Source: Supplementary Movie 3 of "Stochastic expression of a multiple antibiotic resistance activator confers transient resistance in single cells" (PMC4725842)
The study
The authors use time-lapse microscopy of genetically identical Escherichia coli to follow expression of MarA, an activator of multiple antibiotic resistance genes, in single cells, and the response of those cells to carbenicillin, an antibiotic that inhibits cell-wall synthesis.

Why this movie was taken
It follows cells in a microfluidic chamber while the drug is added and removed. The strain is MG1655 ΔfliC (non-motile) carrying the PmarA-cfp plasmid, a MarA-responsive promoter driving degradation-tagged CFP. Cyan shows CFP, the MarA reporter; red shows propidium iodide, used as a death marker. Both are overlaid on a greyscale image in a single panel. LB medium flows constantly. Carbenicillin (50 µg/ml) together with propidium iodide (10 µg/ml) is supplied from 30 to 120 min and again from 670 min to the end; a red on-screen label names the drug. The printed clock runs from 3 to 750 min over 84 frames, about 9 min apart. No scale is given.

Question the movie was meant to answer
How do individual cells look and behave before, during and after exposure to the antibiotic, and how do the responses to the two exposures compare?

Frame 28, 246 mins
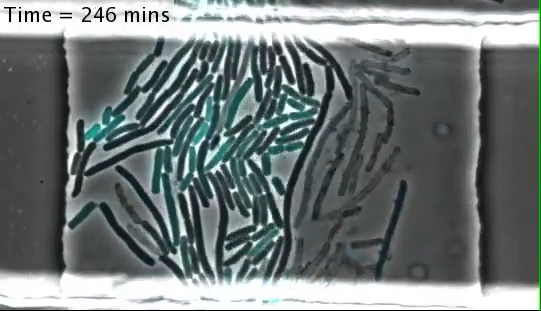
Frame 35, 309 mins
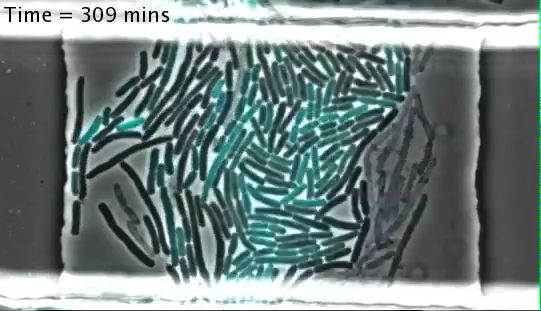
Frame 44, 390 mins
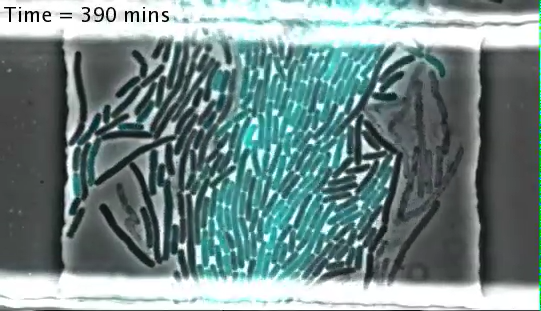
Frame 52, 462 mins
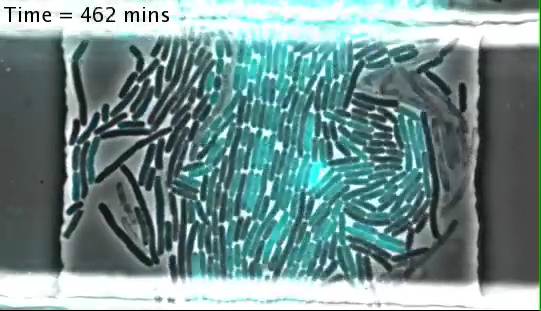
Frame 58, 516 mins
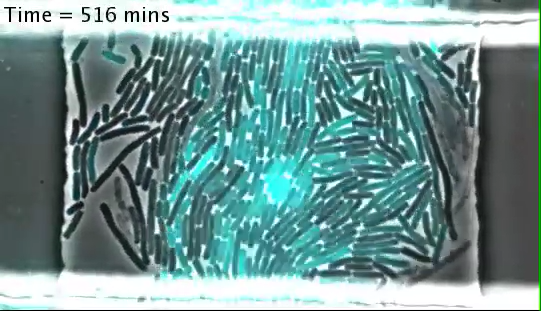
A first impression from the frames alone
Survivors of the first dose divide, then stall for hours and prove leaky when propidium iodide returns. Seen: flank filaments split into short rods by about 246 min. From about 390 min most barely lengthen or move and stay low in MarA-promoter CFP. At 669 min a large group stains almost at once, and most of the rest follow within about 30 min. In the first dose, staining began only at 39 min. Inference: these cells completed one or more divisions but were irreversibly damaged, a delayed death that neither the dye (absent from 129 to 660 min) nor the early divisions revealed. Cells beside the opposite wall grew well, so closeness to a side wall alone does not explain the stall. Local starvation, poor flow or toxic lysate remain possible.

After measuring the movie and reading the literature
Some first-dose survivors leaked before the second dose
In one chamber, bacteria that outlived a first antibiotic dose and were left at one side stopped growing for hours, and 20 of 46 immobile cells there took up the death dye as soon as it returned, so they were leaky before the second dose could have killed them; whether the first dose or their location did this is untested.

What caused this was not tested: there is no untreated chamber, dye-only chamber, flow tracer or second recovery movie. What follows separates what was seen from what is inferred, in one chamber.

Did bacteria that outlived the first carbenicillin dose truly survive? On the left flank, many in the end did not. Filaments there split between about 192 and 282 min and then largely stopped. One filament piece in open space measured about 94 px from 237 to 354 min and 88 px by 660 min, so crowding did not stop it, and for some cells the stall began before 390 min. The flank barely changed between frames while the centre churned. I did not count divisions for each stained cell.

When dye returned, 20 of 46 immobile flank cells were red in the first labelled frame (669 min), against 0 of 37 in the growing centre; 38 of 46 were red by 687 min and 43 by 705. In dose 1, the first labelled frame had no red cell and the next had one. The early 20 were therefore leaky before the second dose could plausibly have killed them. The later 23 are undated: pieces of a first-dose corpse nearby also reddened slowly.

The cause is inferred. First-dose damage fits published failed persisters (PMC10090945) and mortality peaking after drug removal (PMC11264686). A local cause fits the single block with a sharp border and one newcomer that slowed and stopped there. Against a purely local cause, a second newcomer divided in the same corner, and 2 of 3 newcomers stayed unstained beside reddening flank cells; the third could not be scored. Light exposure every 3 min is a third confounder. I lean to place acting perhaps on weakened cells, without strong confidence. Phase paleness, which first seemed to mark earlier death, failed within every group.

Movies 1 and 2 cannot test recovery. Movie 2 shows slow, very dim staining in dark, non-elongating cells under continuous drug, so that feature is not special to recovered cells.

The paper says survivors 'divide and regrow normally'. Figure 3 shows the flank dark at 450 min and red at 750 with nothing between, so a reader could take that red for second-dose killing, though at least 20 of the 46 cells counted here were already leaky. This is a new case of a known kind and a caution about the figure, not a new mechanism.

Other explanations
1. Delayed death from first-dose damage as sole cause (30%, untested). For: growth, division, stop and leak in that order for the patch; 2 of 3 newcomers unstained; published precedents (PMC10090945, PMC11264686). Against: one sharp spatial block, and nearby survivors' descendants regrew. Growing cells may push damaged ones out of the centre, which weakens that objection.
2. Accumulated light (10%, untested). Images were taken every 3 min; immobile cells receive every exposure, newcomers fewer. Fits, but no light control exists.
3. Intact, de-energised cells taking up dye slowly (about 10%; a candidate for the 23 of 46 that stained after 669 min). For: slow ramp, phase-dark, no lysis. Against for the early 20: prompt staining.
4. Second-dose killing: <2% for the 20 early cells; not excluded for the later 23, although no flank elongation was seen.
5. Artefact (<1%): 0/37 growing-centre cells passed the same test at 669 min.

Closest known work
Nearest opened: PMC10090945 (passages). After ampicillin, E. coli persisters are healthy (~73%), damaged (~25%) or failed (~2%); damaged ones divide into viable and nonviable daughters; failed ones grow, stop and often lose membrane integrity. Same: growth after a beta-lactam that later fails. Different: nonviable daughters lie within growing microcolonies and failed persisters do not complete division; ours is a contiguous patch left by filamenting survivors. 
PMC11264686 (opened, passages): repeated 90-min ampicillin doses with PI in a mother machine; mortality peaked 30-60 min after the first dose ended. Same design, much shorter delay.
Left as new: only that, in this chamber, a stalled patch was leaky before dose 2 and the paper's figure does not show it; no new mechanism.
Abstract only: PMC5007472 (continuous PI perfusion, the remedy), PMC6482146 (PI underestimates viability of adherent cells); PMC6624017 (yeast monolayer gradients); PMC5738893 (VBNC cells after drug removal).

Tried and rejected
Phase paleness as a dye-free sign of earlier death: rejected, not significant within any group and negative in the outer one. Dating the outer cells' leak by staining time: rejected, corpse pieces ramp slowly too. Rise-above-baseline red: replaced by absolute red, since falling cyan gave 3/38 false positives in the centre. Edge cells of the growing mass as a spreading leak: not safe, 2% of pixels above threshold at 750 min with cyan falling and the mask shrinking. Starvation as a complete explanation: one newcomer divided in the same corner. CFP as evidence of damage: haze and pre-drug edge darkness. Third newcomer's late red: its region was vacated, so unscored.

